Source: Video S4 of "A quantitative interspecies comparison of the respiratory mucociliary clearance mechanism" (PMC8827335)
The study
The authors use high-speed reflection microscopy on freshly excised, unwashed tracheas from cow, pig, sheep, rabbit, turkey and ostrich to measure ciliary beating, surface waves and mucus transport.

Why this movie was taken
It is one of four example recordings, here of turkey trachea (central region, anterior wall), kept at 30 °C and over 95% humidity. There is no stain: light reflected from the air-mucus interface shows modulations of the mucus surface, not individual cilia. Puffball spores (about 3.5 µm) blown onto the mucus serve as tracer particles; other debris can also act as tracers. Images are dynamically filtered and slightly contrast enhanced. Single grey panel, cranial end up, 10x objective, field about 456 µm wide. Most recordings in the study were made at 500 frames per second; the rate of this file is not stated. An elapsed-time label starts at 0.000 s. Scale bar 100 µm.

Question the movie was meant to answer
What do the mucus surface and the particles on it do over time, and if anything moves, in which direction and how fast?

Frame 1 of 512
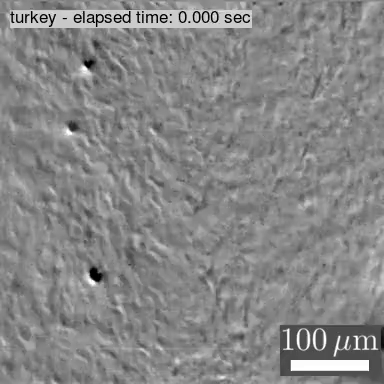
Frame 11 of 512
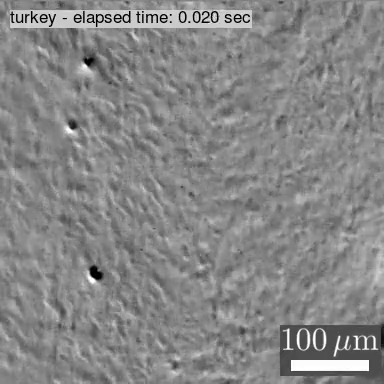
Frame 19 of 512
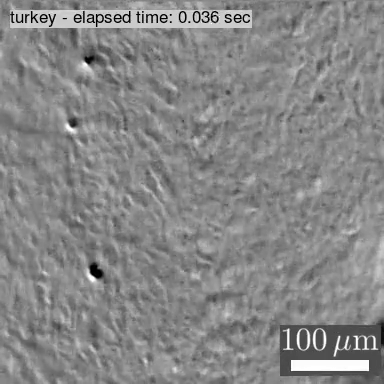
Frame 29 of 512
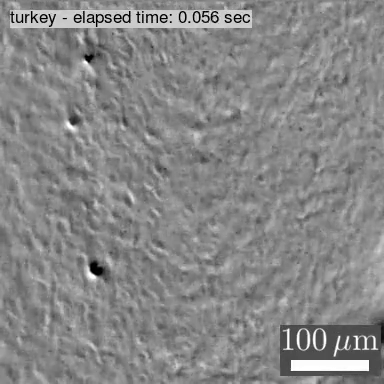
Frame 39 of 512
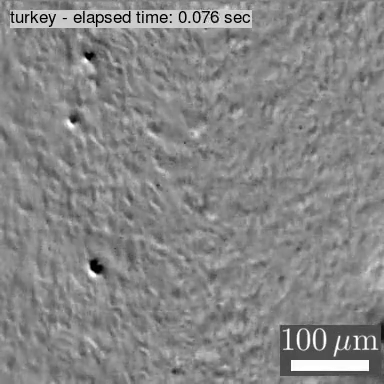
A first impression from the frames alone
Measured relief speed is lower than wavelength times frequency, so carried and travelling relief may be mixed. The notes give a crest spacing of about 22-30 µm, a rhythm near 13.4 Hz and a relief speed of about 150-250 µm/s. For a single travelling wave, spacing times frequency gives roughly 295-400 µm/s, clearly more than the measured speed. The mucus moves at about 120-135 µm/s, so the measured value lies between the two. The surface probably carries at least two components: metachronal forcing from the cilia, which runs faster than reported here, and relief embedded in the mucus, which moves with it. A standing component would also lower the apparent speed. This matters because the similarity of wave and transport speed reported for birds could partly come from such mixing.

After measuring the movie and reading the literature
Why turkey mucus ripples seem too slow
In one turkey windpipe recording, mucus ripples seem slower than spacing times beat rate predicts; at short time delays this is mostly because many ripple sizes and some backward-going ripple share one beat, while texture drifting with the mucus adds little at short delays but more at long ones.

Mucus on the turkey trachea moves headward while the cilia beneath ripple its surface. The first reader noticed that ripples travel more slowly than spacing times beat frequency, and suggested that texture carried by the mucus is mixed in.

The mismatch is real in 3 of 3 zones of this one movie. Tracers move at about 130 µm/s and the surface oscillates near 13 Hz. Modal spacing of 26-39 µm predicts 343-516 µm/s, but the correlation peak at 8 ms moves at 191-236, rising to 259-337 at 24 ms.

Carried texture is real too: a low-frequency ridge at tracer speed, also in tracer-free zones (a check maps), with 5-15% of power against 1-2% for a mirror control.

Evidence against my first conclusion comes next. I had found no effect of removing carried texture at 8 ms, but that measure was too coarse. With sub-pixel peaks, removal adds 11-19 µm/s, or 6-9% of the gap, up to 20% with a wider mask. At 24 ms it closes 17-88% of the remaining gap, so mixing matters at long delays. My synthetic broad-spectrum field was slowed less than the real one, and selecting coarse waves raises speed by construction.

At short delays, however, most of the gap lies within the ciliary field. The beat band alone is slow (179-218 µm/s). Removing backward-going power closes 14-41% of the gap in 3 of 3 zones, giving 254-276, near frequency over mean wavenumber (233-274). What remains is the difference between mean and modal wavelength: many ripple sizes share one beat, making a flat band rather than one ridge. Whether backward power means opposite-going waves or patchy phase is untested. So is everything on unfiltered recordings.

Cow, pig and sheep show the shortfall and delay dependence in 6 of 6 zones; backward removal helped in 5 of 6. Slow content mattered more in sheep and one cow zone. The effect is therefore not peculiar to birds.

The source paper filters in time first (Fig. 3), calls the field disordered and broad, and reports one peak-tracked speed per recording. Fig. 11 prints beat, wavelength and speed side by side, but I found no comparison of their product with the speed.

This is a methodological caution, expected for broad-spectrum patterns (established knowledge). One turkey recording cannot say whether published bird speeds are biased. A test would repeat this by lag and wavelength on the raw recordings; Ryser 2007, unread, may already address it.

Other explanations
1. Carried relief as main cause: about 10% at short lag (6-9% of the gap, at most 20%); clearly contributes at 24 ms (17-88%) and may dominate there in 1 of 3 zones.
2. Backward or standing part: 14-41% of the 8 ms gap, 3 of 3 turkey zones and 5 of 6 other zones. Partial cause, about 75%; physical nature untested.
3. Spacing misread, true 11-18 µm: beat-band mode is 26-39 µm, so no in the reader's sense; but the mean-wavenumber wavelength is 18-20 µm, so it is partly a choice of average.
4. Scale, frame rate or codec: a scale error cancels, times are printed, 3 of 3 other movies show the same. About 3%; compression effects not separately tested.
5. Dynamic filtering before release may have weakened carried texture, so its share could be larger. Not testable without raw data.

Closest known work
Nearest, opened: PMC8827335, the source paper: same movie, disordered broadband field, correlation-peak speed. Left as new: in this recording the speed depends on lag, spacing x frequency disagrees with it, and the carried, backward and broad-spectrum parts are measured separately. PMC9940908 (opened, passages): zebrafish nose cilia, locally synchronised patches with direction and wavelength from phase gradients; no mucus surface. PMC11444503 (opened, passages): airway metachrony by µOCT; no such comparison in those passages. PMC5936933 (abstract only): Taylor's hypothesis, a general analogue. Ryser et al. 2007, the methods source, was not found and not read; it may already cover this.

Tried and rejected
A check printed 'best v' values: NaN-corrupted, maps only used. A check claim of no change at 8 ms: replaced by sub-pixel a check. Carried subtraction in cow and sheep: maxima unrelated to tracers, not interpreted; in pig, subtraction lowered the 8 ms speed (144 to 89, 165 to 120), opposite to the mixing idea. Pig particle (217,75): tracking failure. Low-frequency relief as the source of the paper's 121 µm: density mode moves to the first (200 µm) bin only in the low band, all-frequency mode 32-44 µm, not shown. Far-left first half at 4 ms: removal lowered the speed (249 to 216). Single-wavelength control without backward waves gave 506/400/430 against 391, so the synthetic check is rough. A check ran out of memory and was redone.

